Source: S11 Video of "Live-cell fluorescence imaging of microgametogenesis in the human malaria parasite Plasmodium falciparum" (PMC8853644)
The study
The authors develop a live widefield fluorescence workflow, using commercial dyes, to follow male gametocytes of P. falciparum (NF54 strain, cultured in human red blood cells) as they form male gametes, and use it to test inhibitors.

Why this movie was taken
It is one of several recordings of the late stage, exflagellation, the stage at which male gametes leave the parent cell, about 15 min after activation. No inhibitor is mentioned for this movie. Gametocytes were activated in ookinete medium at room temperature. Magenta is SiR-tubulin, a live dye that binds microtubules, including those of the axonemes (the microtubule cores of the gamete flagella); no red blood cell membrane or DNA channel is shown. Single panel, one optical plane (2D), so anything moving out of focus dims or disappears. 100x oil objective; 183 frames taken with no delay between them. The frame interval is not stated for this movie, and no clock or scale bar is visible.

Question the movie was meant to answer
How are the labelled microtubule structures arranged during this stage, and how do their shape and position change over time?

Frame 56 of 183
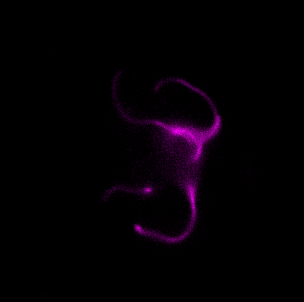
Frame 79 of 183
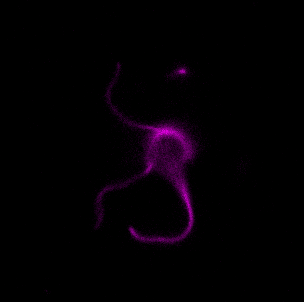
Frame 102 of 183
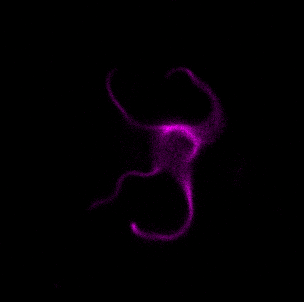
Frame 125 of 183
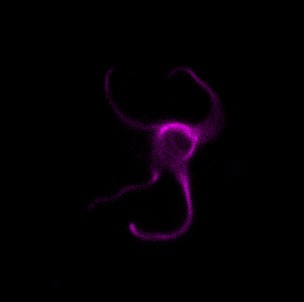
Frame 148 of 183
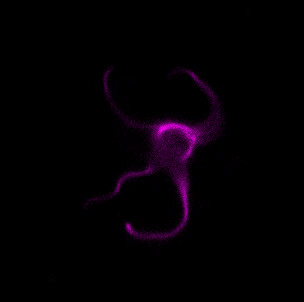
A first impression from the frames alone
Flagella on one cell lose motility one after another, stop while bent, and keep their microtubules. Seen: the strongly labelled flagellum holds a hook with little change after about frame 56. The second thin flagellum reshapes little after about 79, the rim-nearest one settles into a C after about 102, and the fourth still flexes slowly to the end. All stay labelled and curved. Known: ATP depletion can arrest axonemes with bends preserved, and P. berghei gamete motility depends on glycolysis. Inference: one cell-wide energy failure would be expected to slow all four roughly together unless each flagellum has its own local supply or load. The staggered loss could reflect per-flagellum ATP, local light damage, or adhesion. The brightest flagellum is among the first to fade, which would fit dye- or light-related damage, but this is a single case.

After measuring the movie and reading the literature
Malaria gamete flagella go still unevenly under imaging
In one filmed malaria parasite, the four visible gamete flagella slowed unevenly and froze while bent; similar slowing occurs in all five dye-only fluorescence movies examined, most plausibly because filming harms the parasite, although the cause was not tested.

The cause cannot be tested with these files: no movie varies light dose, and none reports ATP or adhesion. What can be tested is whether, and in what order, the flagella stop.

In this one exflagellating P. falciparum cell, 4 of 4 visible flagella and the body lose motion, staying bent and labelled; total signal falls only about a fifth. The lower-left still flexes slightly at frames 178-182.

The reported sequence holds only in part. With local drift removed, the last large change is at frame 49 for the bright lower-right hook, 97 for the upper-right, 104 for the upper-left and 181 for the lower-left. Lower-left last is firm, hook before upper-right is firm, but hook before upper-left is not (69% of resamples), and the two upper flagella cannot be ordered. The upper-left did not stop at 79: it paused at 51-58, restarted and swung again at 103-104.

Motion declines in all five SiR-tubulin-only movies, this one included, and in 17 of 18 regions measured; the brightfield movie S8 stays level, but is unmatched. S13 collapses almost collectively around frames 110-124. Against a simple whole-cell failure, one S10 flagellum increases its motion while its siblings go still.

The plain explanation is loss of viability under continuous fluorescence. The authors say phototoxicity limited recording and 'parasite motion halts during loss of viability'. A separate lattice light-sheet study suggests phototoxicity may explain why this work missed some exflagellation. Natural ageing fits less well, since P. berghei gametes beat for tens of minutes and the film probably lasts under a minute (inferred from intervals in Fig 3 and S1E).

The uneven timing has several uncontrolled candidates. Brighter regions stop earlier in 18 of 25 within-movie pairs (one-sided p = 0.048), with S14 reversed; this borderline result favours local dye or light damage more than I first judged. But brightness also follows bundling: the hook has about 2.2 times the label of the thin flagella, consistent with paired axonemes that were never resolved. Tips settling in place fit adhesion but equally simple arrest. Weak coupling between flagella (mean r 0.12) may be towing. Separate energy supplies are possible, as the hexose transporter appears at the gamete surface and motility needs glycolysis, but are untested.

The halt is in the source paper; unequal stopping is not in the text, Figs 3 and 5, S1 or S2 Figs, nor in the papers read. It is a modest new case of known motility loss, clear in two of five cells.

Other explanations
1. Local light or dye dose (brightest stops first), as a contributor to the stagger: about 0.25, raised after a new test. Within movies, brighter regions stop earlier in 18 of 25 pairs (one-sided permutation p = 0.048, borderline); the sign agrees in 4 of 5 movies and reverses in S14. Brightness is confounded with bundling, focus and static body light in the region, so this is not causal.

2. Bundling, adhesion or towing: about 0.35 for most of the stagger. LR cross-section carries about 2.2 times the label of UL or LL, and the S10 thick bundle stills early. Against: no doublet is resolved in LR; tip scatter falling to 1-2 px is equally expected from simple arrest; adhesion unmeasured.

3. Per-flagellum energy or motor state: about 0.15. S10 left favours it; collective S13 halt and shared decline oppose it. Hexose transporter at the gamete periphery and glycolysis-dependent motility are known in P. berghei (PMC4150949).

4. Natural senescence: about 0.1; gametes can beat for tens of minutes, and this film probably lasts under a minute (inferred from Fig 3 and S1E intervals).

5. Focus artefact: about 0.1 for the order, under 0.05 for the decline.

6. Docetaxel moiety of SiR-tubulin stiffening axonemes: about 0.05; dye is present in all fluorescence movies, so not excluded.

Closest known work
Nearest, opened: PMC8853644 (source). Same: parasite motion halts with loss of viability, label retained for 3D. Left as new: the unequal timing between flagella on one cell, measured in S11 and clearest in S10.

PMC4150949, opened: P. berghei free gametes are fast, slow or immotile; inhibiting glycolysis shifts the proportions, and gametes become immotile after more than 40 min beating. Differs: free gametes, no siblings on one parent.

PMC9338275, opened passages: lattice light-sheet P. falciparum gametogenesis; says phototoxicity may explain a discrepancy with the source study. No per-flagellum motility in the passages read; its movies were not seen.

PMC12223287, opened: LDH2 knockout reduces exflagellation centres but free gamete beating is normal. No stopping sequence.

PMC4835847, opened: microgamete window about 30 min, glucose may limit swimming. No sibling comparison.

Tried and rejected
Tip tracking was noisy (region clipping; false LL jumps at frames 150-165), so only scatter was used. Curvature kymographs not made because proximal segments leave focus. The doubled line in the frame 5-6 average is motion: single frames show one line. S12 has the same size and frame count as S11 but shows another cell. My first noise floor was too low and was replaced. My earlier statement that brightness did not predict stopping was too strong: a pooled test is borderline positive. A check and the S8 step of a check failed and were redone. Searches for light-induced flagellar arrest found nothing specific.

